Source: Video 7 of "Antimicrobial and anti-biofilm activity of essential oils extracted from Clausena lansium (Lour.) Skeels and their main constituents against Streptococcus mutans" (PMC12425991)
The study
The authors extract essential oils from the leaves, seeds and peels of the plant Clausena lansium, measure their main constituents, and test the oils and constituents on S. mutans UA159, a bacterium linked to dental caries. They examine growth, biofilm and expression of biofilm-related genes.

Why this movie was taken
It belongs to a set of time-lapse movies of single wells of a 96-well plate, covering medium only, untreated bacteria, and bacteria with each oil at three concentrations. By file number and the supplementary list, this well holds S. mutans in BHI broth with seed oil (EOS) at 2.00 mg/mL, the middle of its three concentrations. Grey-level images from an automated live-cell imager, 4× magnification, 37 °C, 5% CO2; no fluorescent marker is mentioned. One panel, whole well in view. The methods state one image every 30 min for 48 h; the file has only 72 frames (about 70 distinct), so the exact time per frame is unsure. No clock visible in the two frames seen. Scale bar 2000 µm.

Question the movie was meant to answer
Does biofilm form on the well bottom with this oil present, and if so, when and how does its appearance change?

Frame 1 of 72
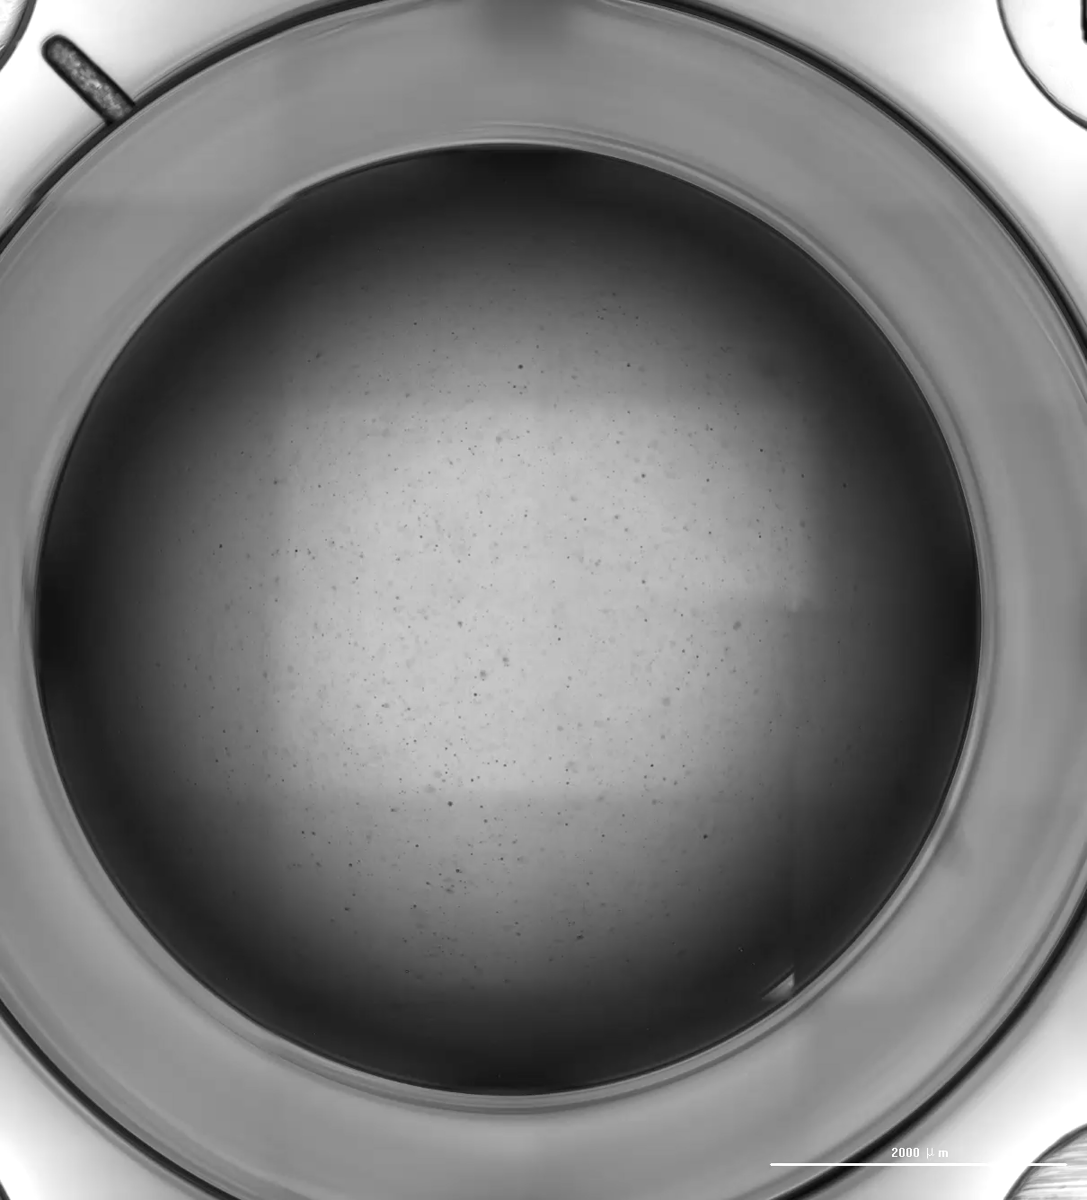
Streptococcus mutans is at the starting point of surface colonization here, with no biofilm recognizable on the well floor. This non-motile coccus reaches a surface by settling, often as chains or clumps, then holds on through surface adhesins. It divides in place and builds a matrix: from sucrose its glucosyltransferases make sticky glucans, while in broth without added sucrose, which BHI appears to be, protein adhesins and extracellular DNA probably matter more. It ferments sugar to acid, which is how its biofilms damage enamel in the mouth.

The seed oil at 2.00 mg/mL tests this sequence. Hydrophobic oil constituents commonly disturb bacterial membranes, so they could slow division, block attachment or weaken the matrix; this movie can show the resulting deposit but not which step failed.

For now the broth transmits light evenly through the centre, and only scattered specks interrupt it, without a continuous film or connected clusters. Individual cocci, under a micrometre across, are far too small to resolve at this scale. The specks, tens of micrometres wide, are probably undissolved oil droplets, perhaps with some bacterial clumps, because the medium-only and untreated wells start almost free of them. The 4.00 mg/mL well does too, however, so oil dose alone does not set their number. The dark periphery, present in the medium-only well as well, is meniscus shading rather than growth. Spreading, merging or new texture between specks would signal biofilm.

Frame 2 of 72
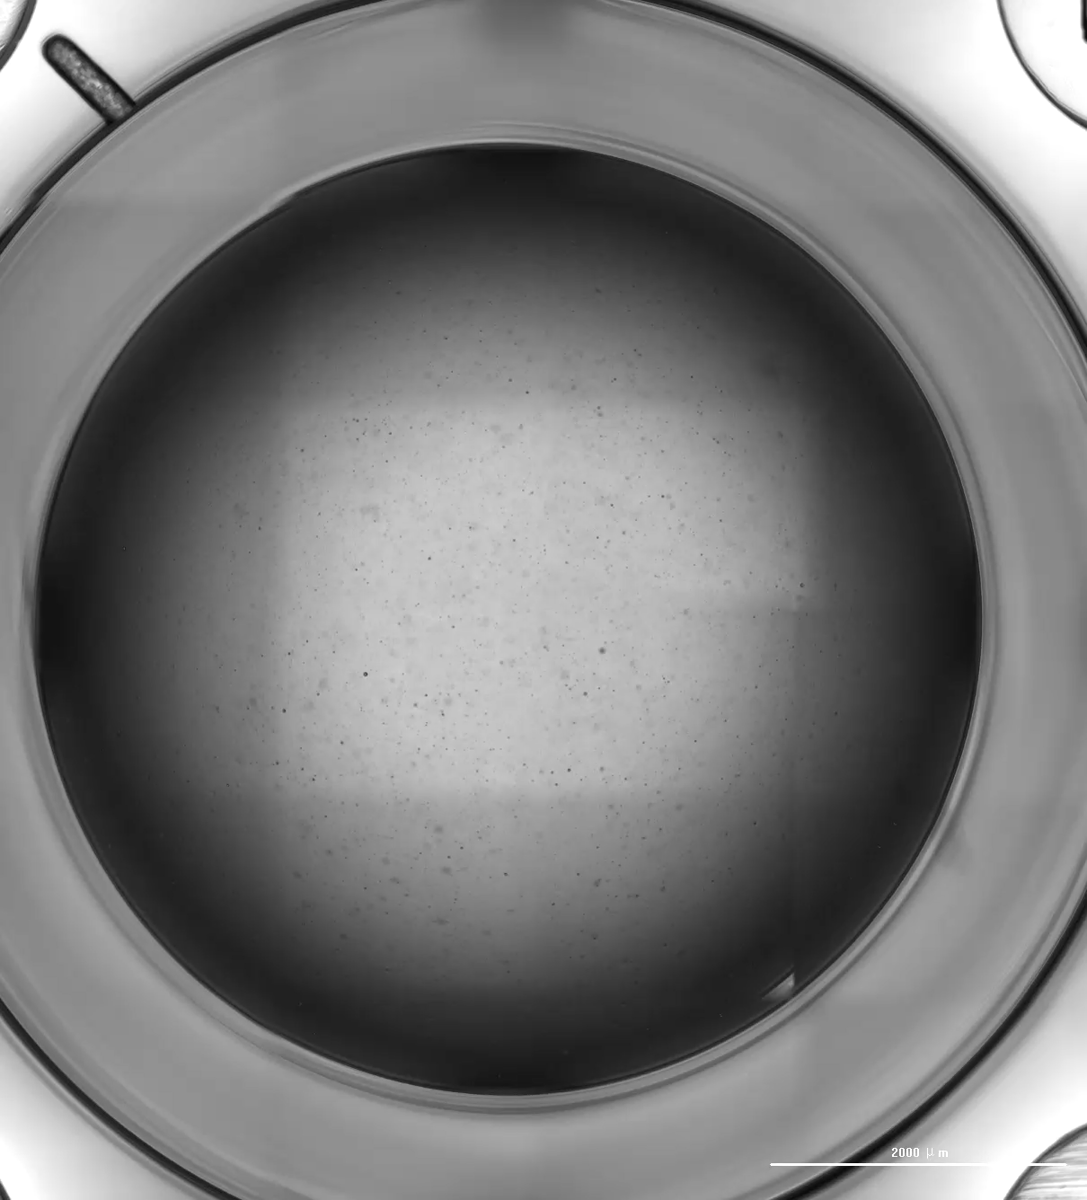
Streptococcus mutans has still built no recognizable biofilm, and the visible particles are not yet anchored to the well floor. The speck pattern of the first frame cannot be matched to this one, even for the largest specks, although their overall abundance looks similar. Attached colonies would have kept their places, so these are probably suspended or loosely resting oil droplets or clumps, carried by convection as the plate warms or by plate handling; this coccus does not swim. Some are sharp and others blurred, which fits particles at different depths.

The broth transmits about as much light as before, giving no sign of dense growth. That does not yet show inhibition by the oil: a fresh inoculum normally passes through a lag, and cells could be dividing or attaching singly, below what this magnification resolves. Specks that begin to hold position would be the first hint of adhesion.

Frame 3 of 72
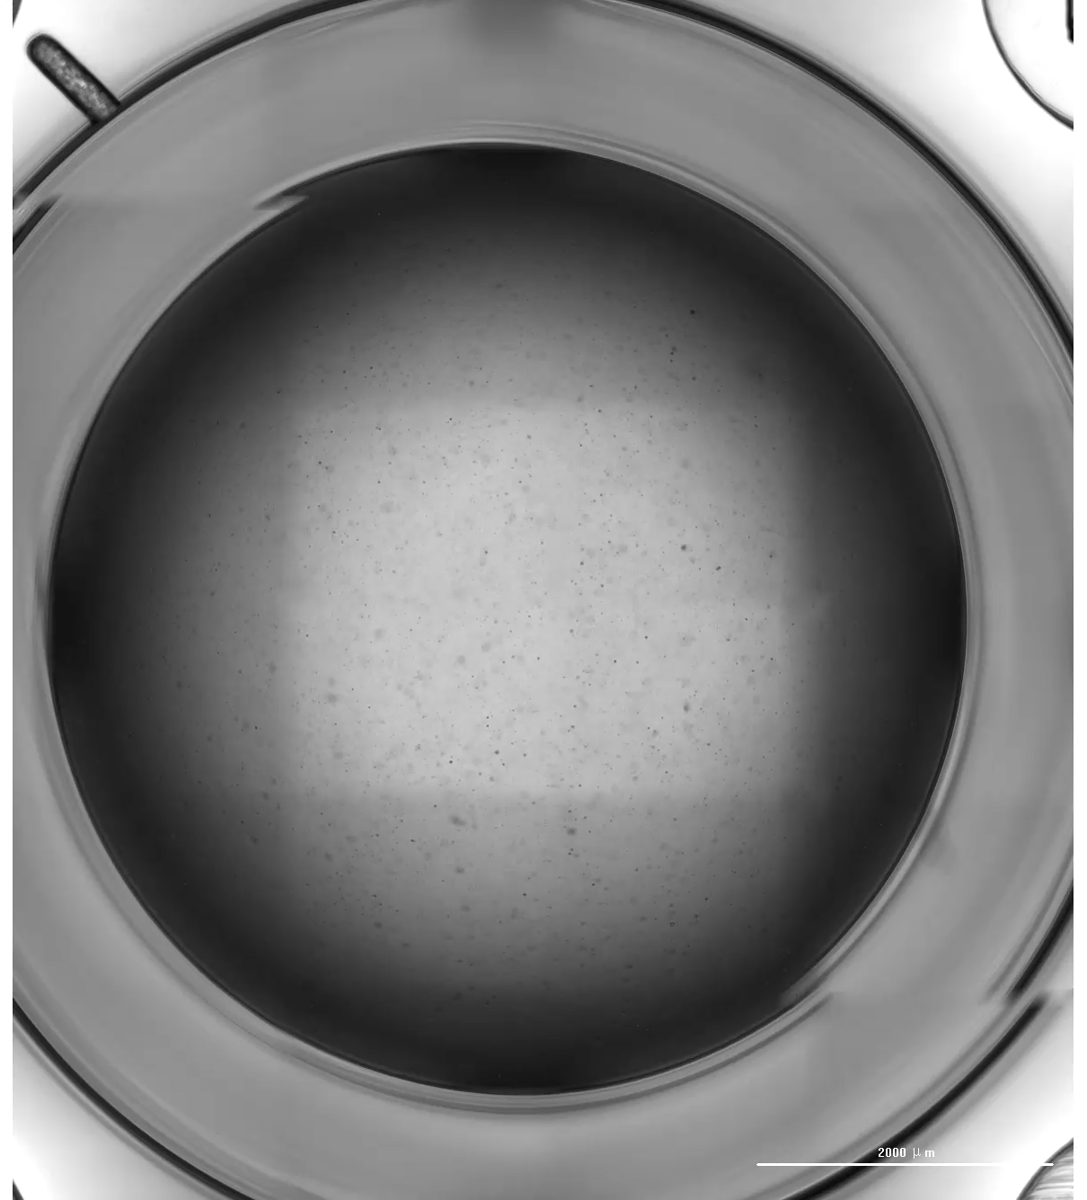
Streptococcus mutans still has no visible foothold on the well floor. The specks have rearranged again: the largest dark particles of the previous frame have no counterparts in place, and the displacement is well beyond the small mismatch between stitched image tiles. This supports the earlier reading that most visible particles are loose oil droplets, medium particles or bacterial clumps carried by the liquid rather than anchored microcolonies.

Neither the abundance of specks nor the light passing through the central broth has clearly changed, so there is no sign of a sedimenting lawn or of strong turbidity. The bacteria are probably still in lag or early division, with too few cells to alter the light. The oil may be lengthening that phase, but so early, and without the untreated well alongside, normal lag and inhibition look the same. Single cocci may already be attached below the resolution limit.

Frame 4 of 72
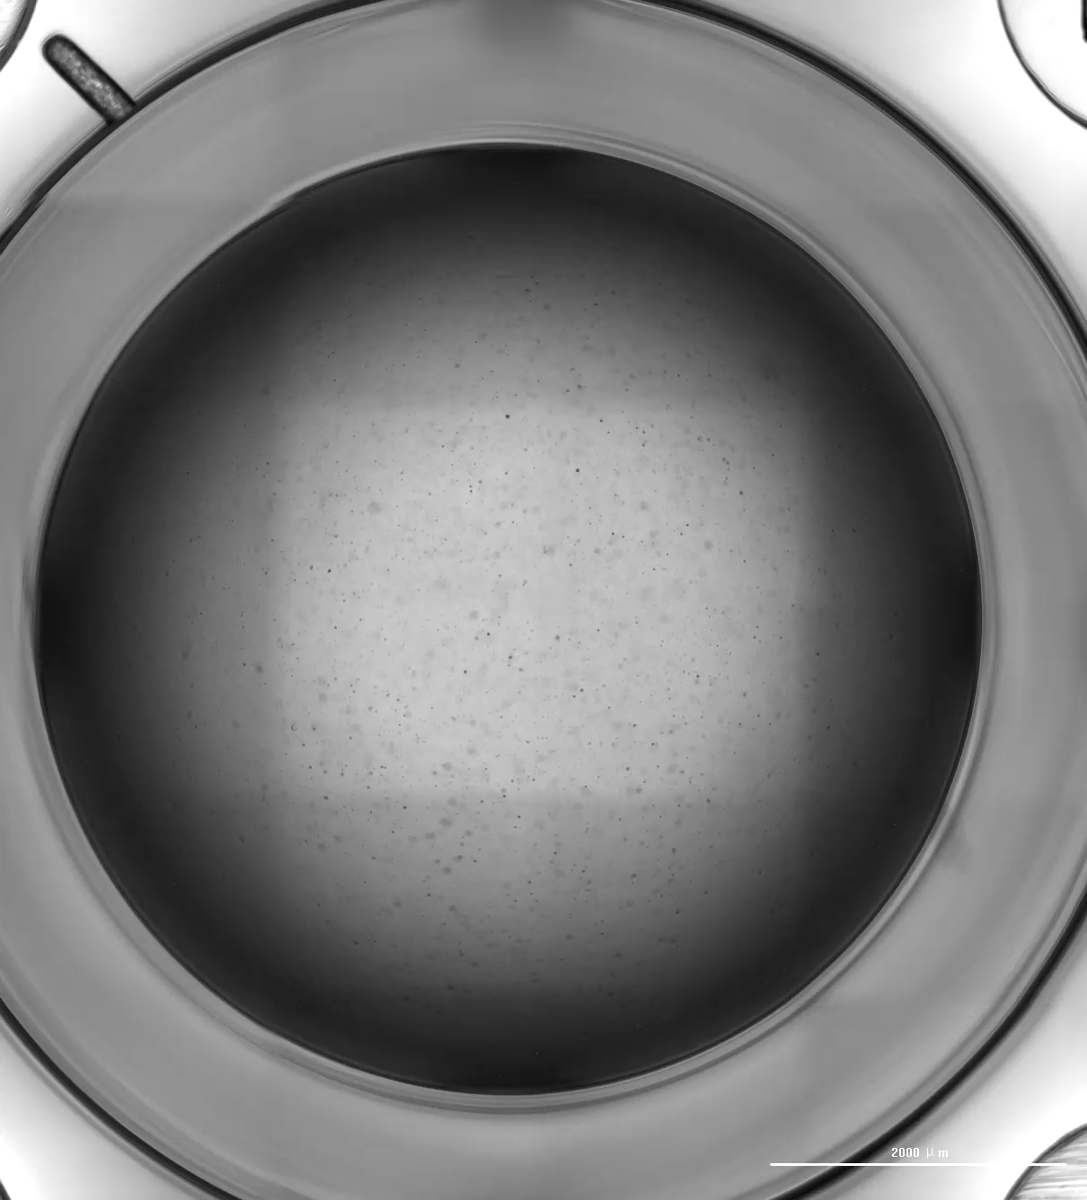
Streptococcus mutans has not visibly changed over this interval, and no biofilm can be recognized on the well floor. The specks have reshuffled once more: the conspicuous dark particles of the previous frame have no matching partners here, even allowing for the small shift of the whole view and the different tile alignment. Their abundance and the light passing through the central broth remain about the same.

Continued movement means that any matrix on the floor is not yet holding these particles; a sticky, established film would probably trap those that touch it. The mix of sharp and blurred specks still suggests particles at several depths. Most essential oils are less dense than water, so droplets among them could stay suspended or rise rather than settle, whereas bacterial clumps should slowly sink. The bacteria may still be in lag or dividing unseen, so this does not yet show inhibition by the oil.

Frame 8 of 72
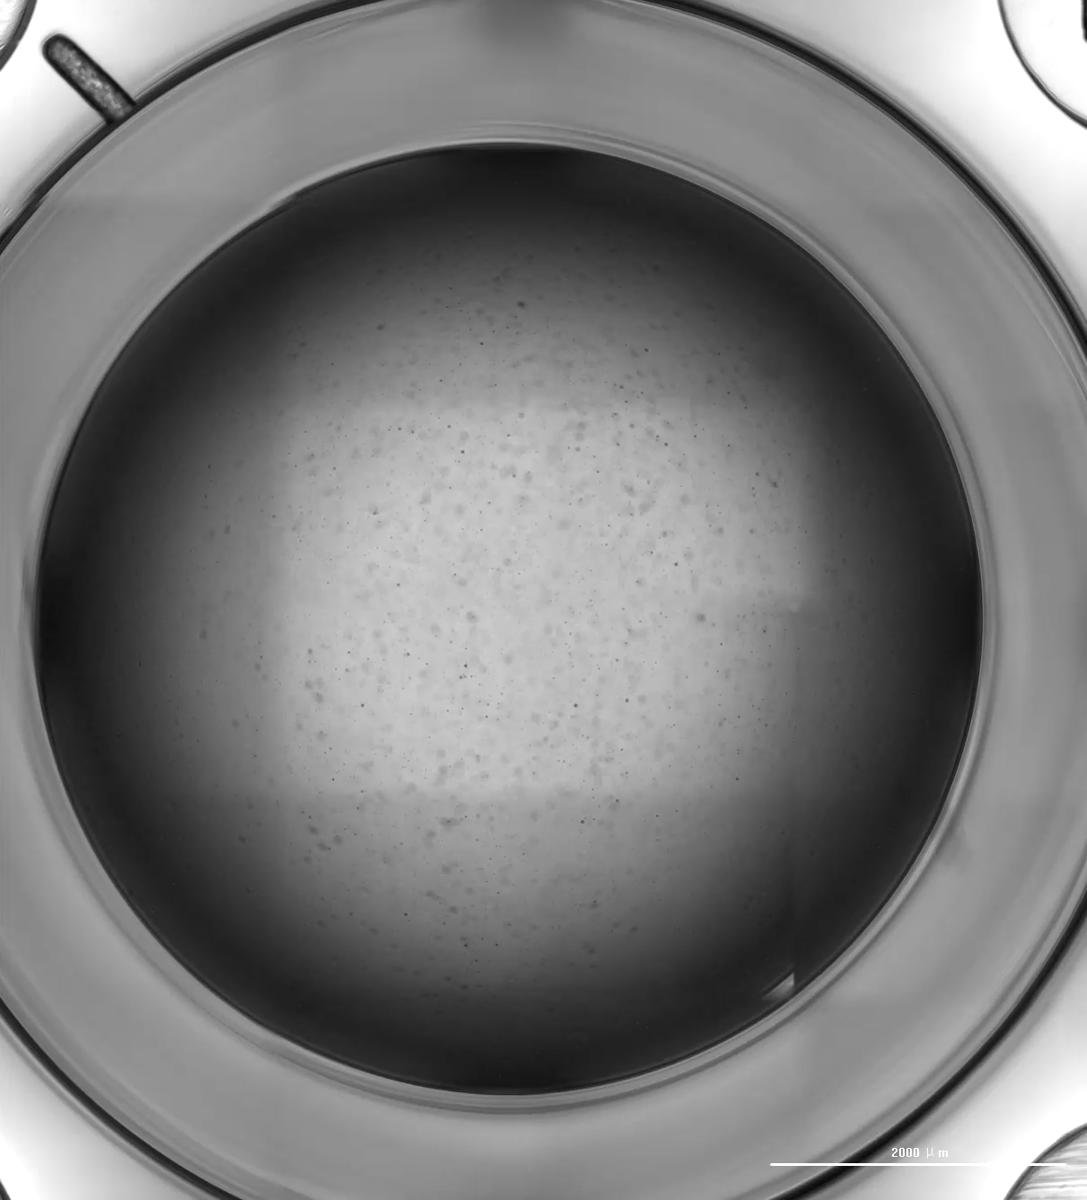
Streptococcus mutans has still formed no continuous or textured layer, but the particles now separate into two populations. Most small, sharp specks keep changing position, as expected for droplets or clumps that are suspended or only loosely resting. A few soft-edged spots, including a solitary one left of the well's centre that was not there in the first three frames, stay in place throughout the interval, so the first material is now being held somewhere in the well.

The fixed spots are not necessarily bacterial. They could be oil droplets or clumps stuck to the floor, which would be blurred if focus lies above it, or deposits at another surface such as the liquid surface or lid. They neither spread nor join, so they are not yet behaving like growing microcolonies.

Soft spots stand out a little more by the end, while the sharp specks remain about as abundant. Light through the central broth is nearly unchanged, whereas in the untreated well it falls to about a quarter over these same frames. The oil is therefore probably already holding back bulk growth, although division too sparse to show would be missed.

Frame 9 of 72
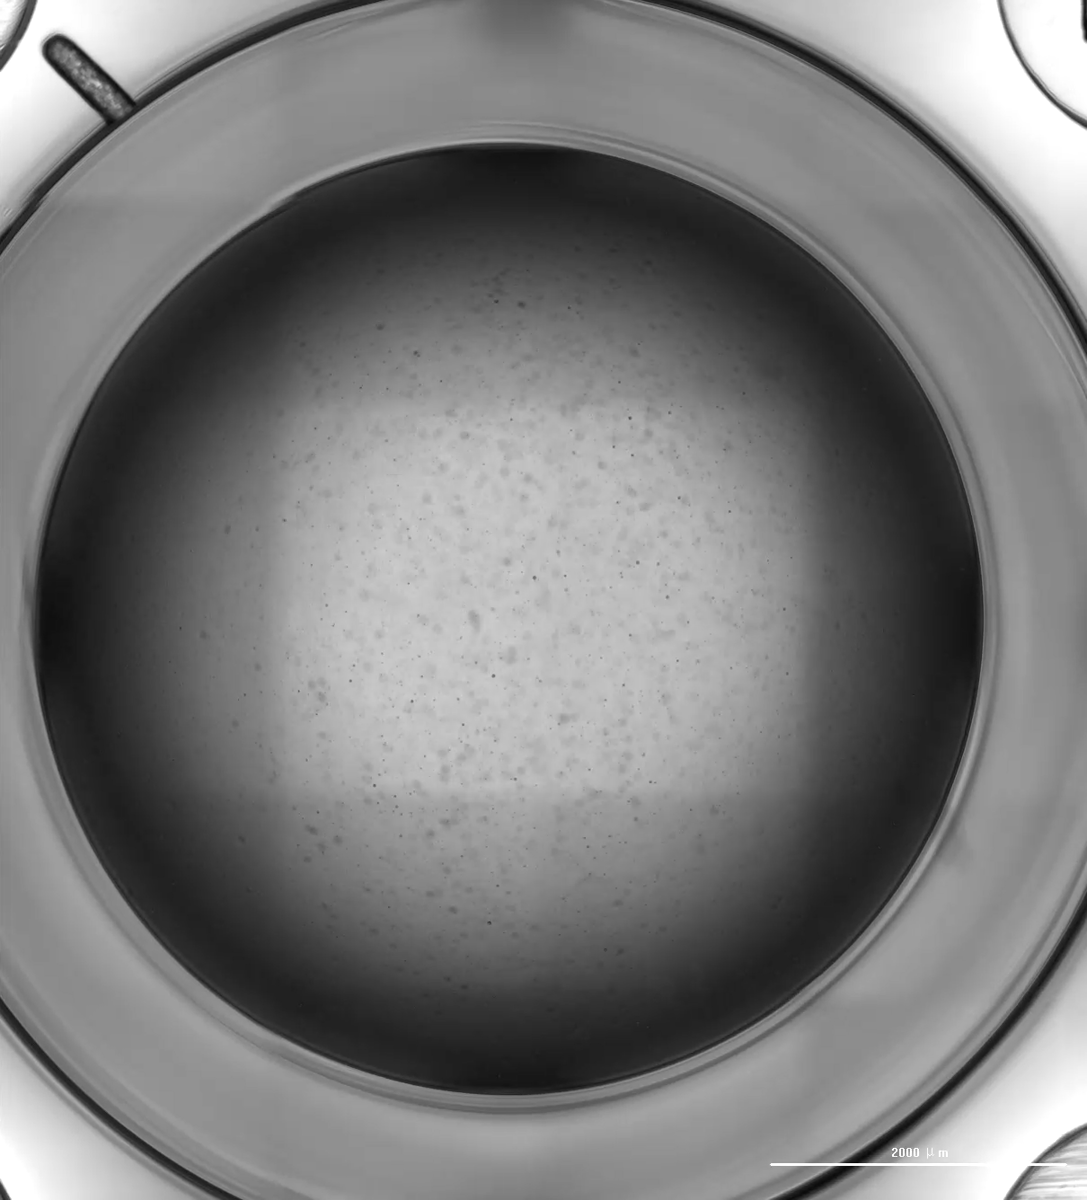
Streptococcus mutans has still built no recognizable biofilm over this interval. The small, sharp specks have rearranged again, so most of these particles remain free of any matrix on the floor. Several soft spots hold their places, including the small group left of and below the centre and isolated ones toward the periphery, which supports the earlier split into mobile and fixed material.

The split is not simply by sharpness, though: a conspicuous soft spot right of the centre has no clear counterpart now, so some blurred particles are probably also loose and merely out of focus. The solitary spot near the centre stays but looks more elongated. A neighbouring particle may have come to rest against it, or imperfect tile overlap may have smeared it; one frame is not evidence of growth.

The central broth still passes about as much light, so bacterial multiplication, if under way, has not produced visible turbidity. By this frame the untreated well has already darkened to under a quarter of its starting light, so ordinary early growth would show. Growth delayed or stopped under the oil is now the better reading.

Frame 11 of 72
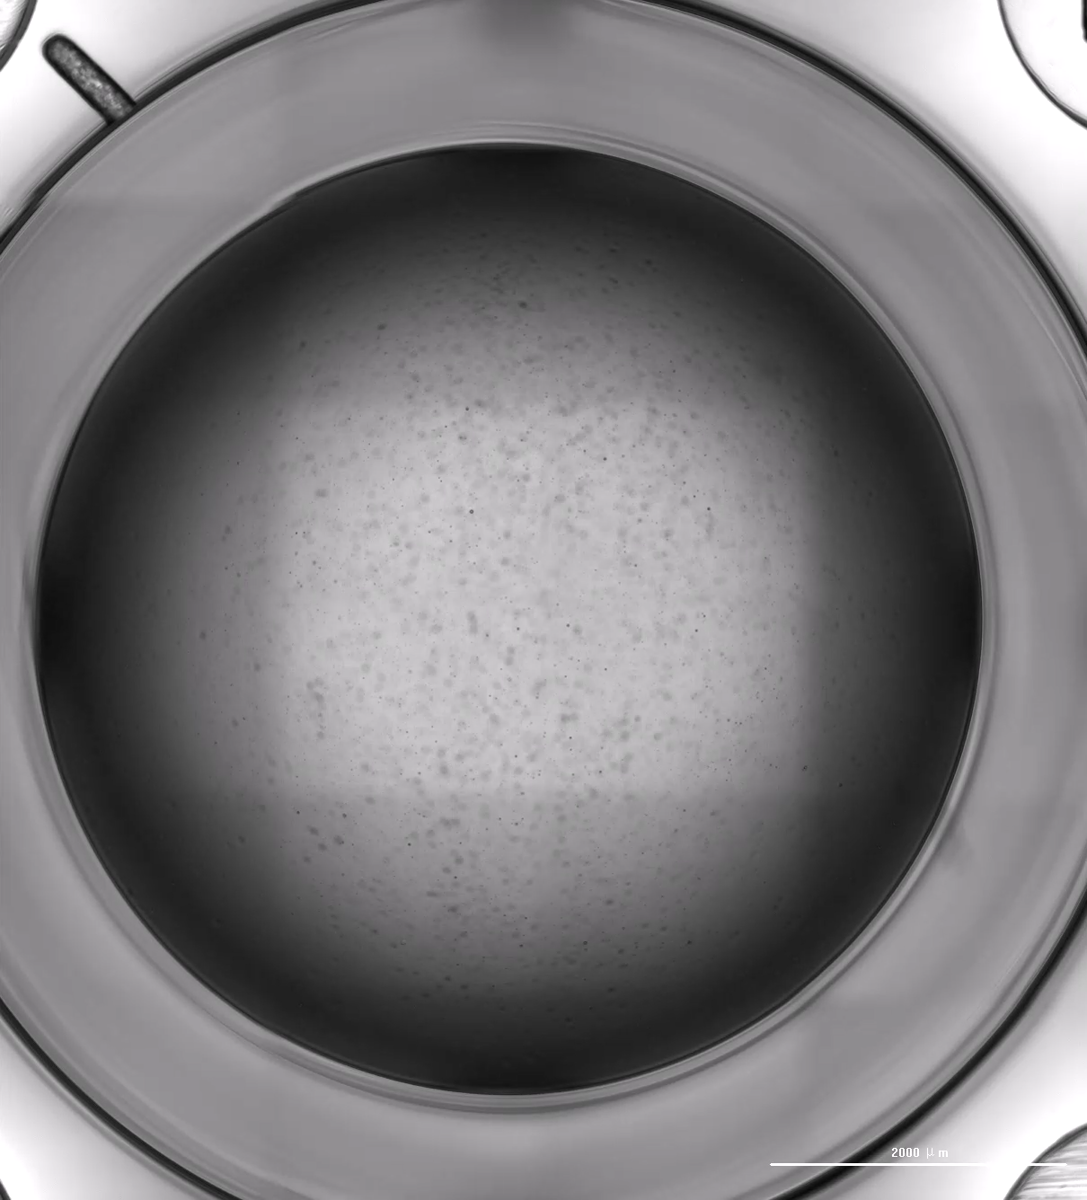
Streptococcus mutans still shows no recognizable biofilm, although more soft-edged material seems to be gathering across the central well. These spots look somewhat more numerous and distinct by the end of the interval. Small clumps of cocci may be settling, or oil droplets may be coalescing or sticking to a surface; a slight focus change would give a similar picture. The spots remain separate, with no film or bridges between them, so a shared matrix is not evident.

The elongated spot near the centre keeps its place and shape roughly throughout, which makes a one-frame tile smear less likely, but it does not enlarge, so it gives no support for a growing microcolony. The group left of and below the centre also persists, while the sharp specks rearrange again and so remain free of any matrix. The broth still passes nearly as much light as before, so bacterial growth is either slow or too sparse to detect.

